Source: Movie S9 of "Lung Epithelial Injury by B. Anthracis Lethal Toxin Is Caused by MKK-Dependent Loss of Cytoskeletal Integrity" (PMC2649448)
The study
The authors expose cultured human airway epithelial cells to lethal toxin, a protease that cleaves MAP kinase kinases (MKKs), and examine barrier function, the cytoskeleton and cell movement. Some cells are given MKK mutants that the toxin cannot cleave.

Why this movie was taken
It is the untreated EGFP-only control in a set of four movies (EGFP alone or non-cleavable MKK1/2 plus EGFP, each without or with toxin). The cells are SALE, an immortalized human lung epithelial line, plated on collagen-coated coverslips, starved for 3 h, and given medium with growth factors all around them (no gradient) just before filming. Single panel, bright field, 20x objective; no fluorescence is shown, so EGFP is not seen. One image every 30 s for 40 min (80 frames); the printed counter runs from 00 to 39, apparently minutes. Scale bar 20 µm.

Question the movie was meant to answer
How do the shape, edge and position of a control cell behave over time after growth factor addition, without toxin?

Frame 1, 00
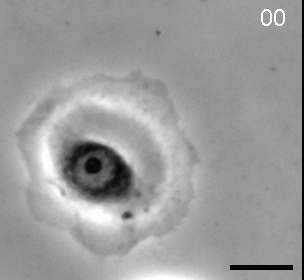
This is a single human airway epithelial cell, spread on collagen with no neighbours touching it, so its whole margin is free to move. At its centre lies the nucleus with one large, dense nucleolus, wrapped in a dark, granular collar that is probably crowded mitochondria and other organelles. Around this thick body the cytoplasm thins into a broad lamella, then a pale, sheet-like rim.

In such cells, growth factor receptors typically signal through Rac and PI3-kinase to drive Arp2/3-dependent actin assembly, which pushes the rim outward, while integrins grip the collagen and myosin pulls the rim back. MKK1/2–ERK signalling helps to tune protrusion and adhesion turnover, and lethal toxin cuts these kinases. Here they are intact, so the movie sets the baseline: with growth factor on all sides, does the cell ruffle in place or choose a direction and travel?

At clock 00 the cell is well spread, nearly 60 µm across, despite starvation. Its margin is scalloped, with broad lobes and small pointed corners, perhaps adhesion sites or retraction remnants. The nucleus sits off-centre, leaving a wider lamella on the side opposite its displacement. That hints at asymmetry, but protrusion spreads around the perimeter and one frame cannot establish a front or direction of travel.

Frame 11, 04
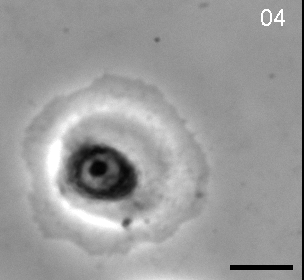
The cell has begun to travel toward the side with the wider lamella, even though growth factor surrounds it evenly, so the asymmetry suspected at clock 00 now looks like a working front and rear. Measured against fixed specks on the coverslip, because the field itself drifts, the broad-lamella margin advances about 3–4 µm in five minutes, the opposite margin withdraws by about 3 µm, and the nucleus follows by about 2.4 µm, a slow start of about 0.5 µm/min. Net actin assembly probably wins at the front, while myosin tension and adhesion release draw in the rear.

The pointed corner on the rear side has largely smoothed away, which fits a retraction remnant or adhesion letting go. Behind the nucleus, the bright phase halo has sharpened into an arc, suggesting a steeper, perhaps contracting, rear cell body. Small peaks along the front appear and vanish between frames, so protrusion is local and fluctuating. Whether this direction persists is still open.

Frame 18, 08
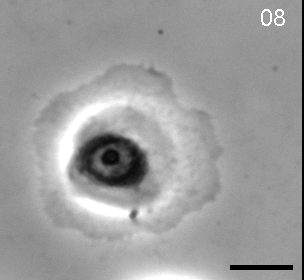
The cell keeps travelling the same way and is speeding up, so its polarity has now persisted for about eight minutes without an imposed gradient. Relative to the drifting coverslip specks, the nucleus moves nearly 3 µm in three and a half minutes (about 0.8 µm/min, up from about 0.5 before), while the rear margin draws in by 2–2.5 µm. Front, nucleus and rear thus advance at similar rates and the cell stays broad, which suggests that protrusion, body movement and retraction are coupled.

The front itself has become uneven: an indentation that formed early in the interval hardly moves, while the lamella on either side extends into lobes, one by up to about 4 µm. Actin assembly is probably stronger in the lobes, with the indentation held by an adhesion, local tension or weaker Rac activity; bright field cannot tell these apart. Small dark peaks that shift along the front are probably brief ruffles. The bright halo now wraps farther around the rear of the cell body, consistent with a steep, thick back behind a thin, advancing lamella.

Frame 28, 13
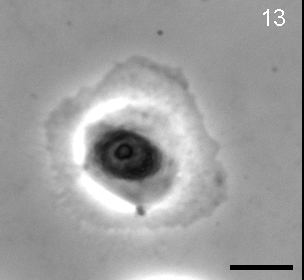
The cell keeps its polarity, but the nucleus and cell body now move faster than the front. The nucleus travels about 5 µm in five minutes, fairly steadily and with a slight swing to one flank, while the forward-most margin gains only about 1 µm and the rear draws in 3–4 µm. The near-equal rates noted at clock 08 were therefore temporary, and the nucleus is becoming more central.

The front indentation fills within about a minute and a half, so whatever held it was short-lived. That stretch later darkens, probably as a ruffle, then straightens and slips back slightly, while the lobe on the flank extends about 2–3 µm. Protrusion is thus being redistributed along the front.

The back of the cell body has pulled into straight sides meeting at a corner, which suggests tension against a remaining attachment. Actomyosin contraction probably helps move the body forward. The nucleus and nucleolus look less distinct, but thickening and focus change cannot be separated here.

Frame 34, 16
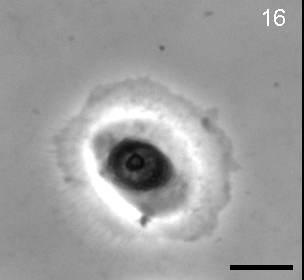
The cell reorganises its front, and protrusion now leads the body again. The straight stretch of margin between the two forward lobes pushes out about 5–6 µm in three minutes, rounding the leading edge. The half nearer the former forward-most tip gains 3–4 µm by clock 14, and the rest follows by clock 16, so the surge spreads sideways along the margin. The former tip slips back nearly 2 µm, while a smaller lobe grows on its far side.

The nucleus advances about 3.6 µm (roughly 1.2 µm/min), more than twice its pace in the first minutes, heading toward the newly filled sector. The swing noted at clock 13 thus continues as a gradual turn, probably as Rac-driven actin assembly shifts along the edge without losing overall polarity. Dark patches that move along the margin are probably ruffles.

At the rear, the angled back of the cell body flattens into one oblique side: its blunt angle beside the nucleus moves in about 5 µm, while the corner bearing a dark knob lags at 1.5–2 µm. This fits contraction with uneven release of attachments. Fine striations at the receding rear margin may be retraction fibres.

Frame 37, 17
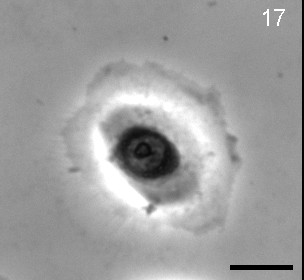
The cell keeps its polarity, but its protrusion now becomes strongest along the sides of the front. Over roughly a minute and a half, one side lobe spreads outward by up to about 3.5 µm, and the margin at the other end of the front gains about 2 µm, filling a shallow indentation. The forward-most stretch between them changes by only about 1 µm. There, dark peaks appear and persist for about a minute, probably because membrane is folding up into ruffles where actin assembly is poorly converted into attached lamella.

The nucleus still travels steadily, by about 1.6 µm (near 1 µm/min), and the granular cytoplasm ahead of it pushes farther into the lamella. Body advance therefore does not depend on the front tip advancing at that moment. The rear knob follows by only about 1 µm, consistent with the uneven adhesion release suggested earlier, probably worked by myosin tension.

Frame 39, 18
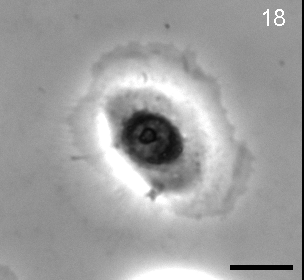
The cell keeps strengthening the two sides of its front. On one flank, a thin sheet advances by up to about 5 µm in a minute, mostly in the first half, and broadens into a lobe. At the other end, the margin gains 2–4 µm. Between them, the forward-most stretch stalls, and its corner slips back about 1 µm. The dark peaks there subside, which supports the reading of short-lived ruffles that gained no lasting ground. Arp2/3-driven actin assembly has probably shifted to the flanks, though bright field cannot show it.

The nucleus still advances about 1.2 µm, so its steady travel continues to be separate from the bursts at the edge. At the rear, the margin withdraws by 1–2 µm. A dark bar there lengthens toward the cell while its outer tip stays fixed relative to the coverslip specks. This is probably a retraction fibre, still anchored to the collagen as the cell pulls away.

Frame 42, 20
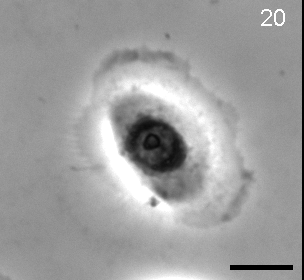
The cell shifts its protrusion back to the stretch between its two flanks, which weakens any idea that the flanks were splitting the front. The forward-side margin just beyond the stalled corner bulges outward by about 3–4 µm, mostly in the last half-minute. Meanwhile the flank sheet that surged before stalls at its tip, loses about 2 µm along its forward side, and narrows into a dark, knobbed band. The margin at the other end gains only 1–2 µm as it darkens. Both flanks are probably folding upward into ruffles where adhesion to collagen is weak.

The nucleus still advances about 1.6 µm (near 1 µm/min), toward the new bulge. Behind it, the rear withdraws by about 2 µm, and the dark bar roughly doubles in length with its outer tip fixed, strengthening the retraction-fibre reading. The rear knob moves barely 0.6 µm and now stands apart from the cell body, as if tethered while contraction draws the body away.

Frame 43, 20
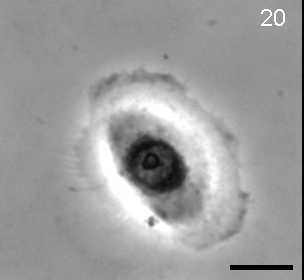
The cell pauses its shift of protrusion toward the middle of the front, while its body keeps creeping forward. Relative to the coverslip specks, the new forward-side bulge gains almost nothing over this short interval and darkens at one point, as an edge might when it folds up instead of gaining ground. The clock 20 surge was therefore a brief burst.

Along the flank that had narrowed into a dark band, the band shifts out toward the margin and breaks into patches, while the margin itself moves by no more than about 0.7 µm. Its ruffle is probably redistributing along the edge without yet winning new ground. On the opposite flank the dark band thins in its middle and gathers toward its ends, and the margin there moves by about 1 µm at most.

The nucleus and its collar advance only about 0.4–0.5 µm, broadly in keeping with the earlier pace. The retraction fibre's tip stays fixed, and fine parallel striations beside it now look clearer, suggesting several more rear attachments still holding under tension.

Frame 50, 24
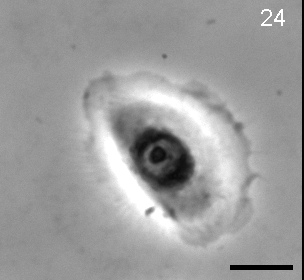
The cell keeps travelling forward, but the edge gains ground by surge and partial slip. The nucleus advances steadily by about 3 µm (near 0.9 µm/min). The forward margin bulges outward until about clock 23, then part of it slips back about 2 µm, leaving a net gain of several micrometres. Fine spikes protrude there, and one keeps a nearly fixed tip as the margin recedes, which fits retraction fibres more than growing filopodia. Actin assembly probably outran adhesion, leaving a few anchored points.

On the flank farther from the rear knob, the banded margin gives up about 3 µm as the forward margin gains, so lamella is lost in one sector while it is built in another. Its outer end gathers into a pointed, dark corner and reopens as a rounded sheet, probably a ruffle unfolding; the opposite flank pushes out a new lobe in the last half-minute.

At the rear, the long fibre fades out between clock 21 and 23 and the striations weaken, consistent with attachments releasing, though weak contrast could hide remnants. The knob now moves about 3 µm, so it is not firmly tethered as suggested earlier; it may be a particle carried on the cell.

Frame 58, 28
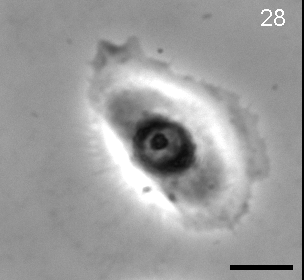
The cell keeps travelling the same way with separate parts of its front surging in turn. The flank farther from the rear knob advances first, gaining about 6 µm by clock 25. It then stalls while a dark, probably ruffling, band forms along it, and after clock 27 it pushes out again into a two-cornered sheet. The concave, dark margin between the corners suggests a fold or tension between two leading points. Only in the last minute or two does the forward margin nearer the other flank spread as a thin, ragged sheet, gaining 5–7 µm. The lobe beside it darkens into ruffles and shrinks back with almost no net gain. Local actin assembly and adhesion probably decide which protrusions last.

The nucleus nevertheless advances steadily by about 3 µm. Striations are visible again behind the straight rear, so not all rear attachments had let go by clock 24. The knob moves about 5 µm, outpacing the nucleus and turning, which strengthens the carried-particle reading.

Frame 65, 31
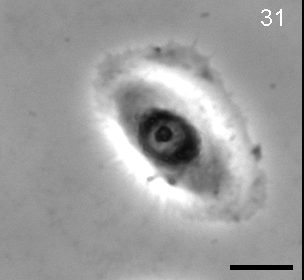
The cell moves its strongest protrusion back to the middle of its front, while the sheets that led at clock 28 fold up and give ground. The ragged sheet first pushes a little farther, then breaks into dark peaks and draws back by about 4 µm after clock 29, leaving a dark knob on the edge that is probably a folded ruffle. So most of its gain did not last, which suggests too few firm adhesions. The two-cornered flank also slips back about 4 µm and flattens.

Between them, a thin sheet surges about 8 µm, mostly after clock 29, and slides across a speck fixed to the coverslip, direct evidence of real advance over the collagen. Past the collapsed sheet, the other flank spreads into a smooth lobe, gaining 5–6 µm. Local Rac activity and actin assembly have probably shifted there.

The nucleus still travels nearly 3 µm, at its usual pace and heading. The rear follows, and fine spikes trailing from it suggest attachments still being pulled free.

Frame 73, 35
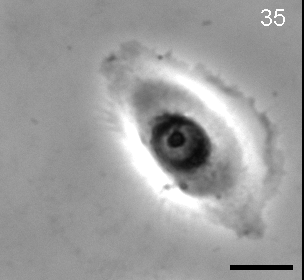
The cell keeps travelling with the same polarity while swapping its leading sheets again, so the surge toward clock 31 was also short-lived. That sheet folds and pulls back about 3–4 µm, leaving dark peaks on either side of the fixed speck it had crossed. These suggest a few points gripping the collagen while the membrane between them gave way.

The neighbouring margin that had collapsed makes the largest gain, advancing about 6–8 µm in two steps, and its dark knob vanishes by clock 33, supporting the folded-ruffle reading. It darkens and holds near clock 34, then pushes out again. Rac-driven actin assembly has probably recovered there.

The former two-cornered flank sends out a new lobe, gaining about 4 µm mostly after clock 34, while the smooth lobe opposite narrows into a dark, pointed corner. The cell thus stretches across its direction of travel, probably under tension between the two ends.

The nucleus advances about 3.4 µm (near 0.85 µm/min), and the rear follows. The knob roughly matches the nucleus, as a carried particle would. Fine striations behind the rear again suggest retraction fibres.

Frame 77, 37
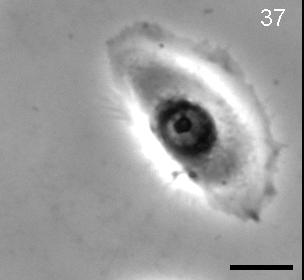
The cell swaps its leading sheets once more while its body keeps travelling. The margin in the middle of the front, which had pulled back, spreads again as a thin, ragged sheet, gaining about 4 µm before part of it darkens, probably as a ruffle. The lobe on the former two-cornered flank rounds out and gains about 3 µm at its front, while its outer side draws in about 2 µm. The joined sheet again covers the fixed speck, so lost ground can be regained.

The sheet that pushed out by clock 35 folds and slips back up to 3 µm, leaving a spike whose tip stays fixed to the coverslip; this is probably a retraction fibre on a surviving adhesion. The opposite pointed corner withdraws nearly 2 µm, so the stretch across the cell is easing at that end.

The nucleus advances about 1.7 µm (0.85 µm/min), its usual pace. The knob again outpaces it, sliding along the rear by about 2.5 µm, as a carried particle might.

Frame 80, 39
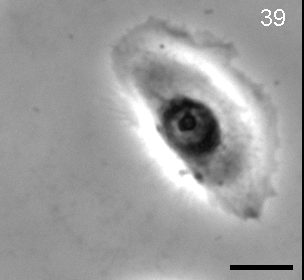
The cell ends the sequence still polarised and travelling, and two parts of the front that had folded gain ground again. The ragged middle sheet pushes out about 4 µm, mostly in one half-minute near clock 38, into an angular lobe. A dark band then forms behind it and its edge darkens, probably as ruffling resumes. The sheet that had slipped back spreads as a thin rim, gaining up to 4 µm. The spike on that margin first shortens and then vanishes without the edge reaching its old tip, so its adhesion probably let go. Both flank corners blunt and draw in by 1–2 µm, easing the stretch across the cell.

The nucleus advances about 1.6 µm (near 1 µm/min), and the rear follows.

Over the whole film, the nucleus has covered roughly 30–35 µm. With no imposed gradient, this control cell thus kept one front and rear while individual protrusions lasted only minutes, probably because Rac-driven assembly and adhesion fluctuate locally within a stable, contractile polarity.

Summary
This airway epithelial cell crawls over collagen by extending a thin lamella on one side and withdrawing the other. Probably Rac- and Arp2/3-driven actin pushes the front while myosin contraction and adhesion release draw in the rear, although this unlabelled film shows no molecules. At clock 00 the cell is roughly round, nearly 60 µm across, with lamella all around and an off-centre nucleus. By 04 it travels toward its wider lamella, and it never reverses. It starts slowly: the nucleus moves about 0.5 µm/min in the first minutes, peaks near 1.2 µm/min at 13–16 as the back of the cell body straightens, then settles near 0.85 µm/min. The rear lamella shrinks, and by 16–20 the cell body has a straight, steep back, with an apparent retraction fibre at 20. Individual front sheets surge by up to 8 µm, fold into probable ruffles and partly slip back within minutes (18–39), while the nucleus keeps advancing, about 34 µm in all. By 39 the cell is roughly 70 µm long across its path and about half as wide along it.

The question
The film answers clearly for this one cell. After growth factor addition, the control cell narrows along its path and lengthens across it, keeps a restless, ruffling front, and migrates persistently. Relative to coverslip specks, the nucleus has moved about 13 µm by clock 16, 18 µm by 20, 27 µm by 31 and 34 µm by 39, along a nearly straight path. Frames 00 and 39 best show the change in shape and position; 20 and 31 show the changing edge.

For control cells generally it answers only partly. There is one cell and no pre-stimulation footage, so growth factor cannot be credited as the cause. In the companion film of a toxin-treated EGFP cell, large sheets ruffle in several directions in turn while the nucleus moves only a few micrometres. That suggests that what is lost is a lasting front, not protrusion itself, but it is again one cell. A review of the toxin work likewise reports blocked polarization and motility, restored by toxin-resistant MKK1/2 (PMC3202839).

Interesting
1. *Moving body, fluctuating front.* After its early acceleration the nucleus holds its pace while sheets surge and slip. Rear contraction or overall cytoskeletal polarity may buffer local protrusion, and the speed-up as the back straightens may mean that the rear sets the pace. The observations are firm; the mechanism is a guess. Image actin, myosin and a Rac reporter together, then inhibit myosin or Arp2/3 separately.

2. *A broad shape travelling sideways.* The cell lengthens across its path, with the nucleus close to the rear, somewhat like a fish keratocyte. This might stabilise direction. Shape is certain, function speculative. Correlate shape with persistence in many cells, or impose shapes on micropatterns and release them.

3. *The rear knob lags, then outpaces the nucleus.* It moves about 7 µm by clock 20, when the nucleus has moved 18 µm, then about 12 µm more by 31, when the nucleus moves about 9 µm. A surface particle might be carried by cortical flow, or a tether might release. The motion is fairly certain, its identity unknown. Track coated beads with labelled membrane, actin and paxillin.

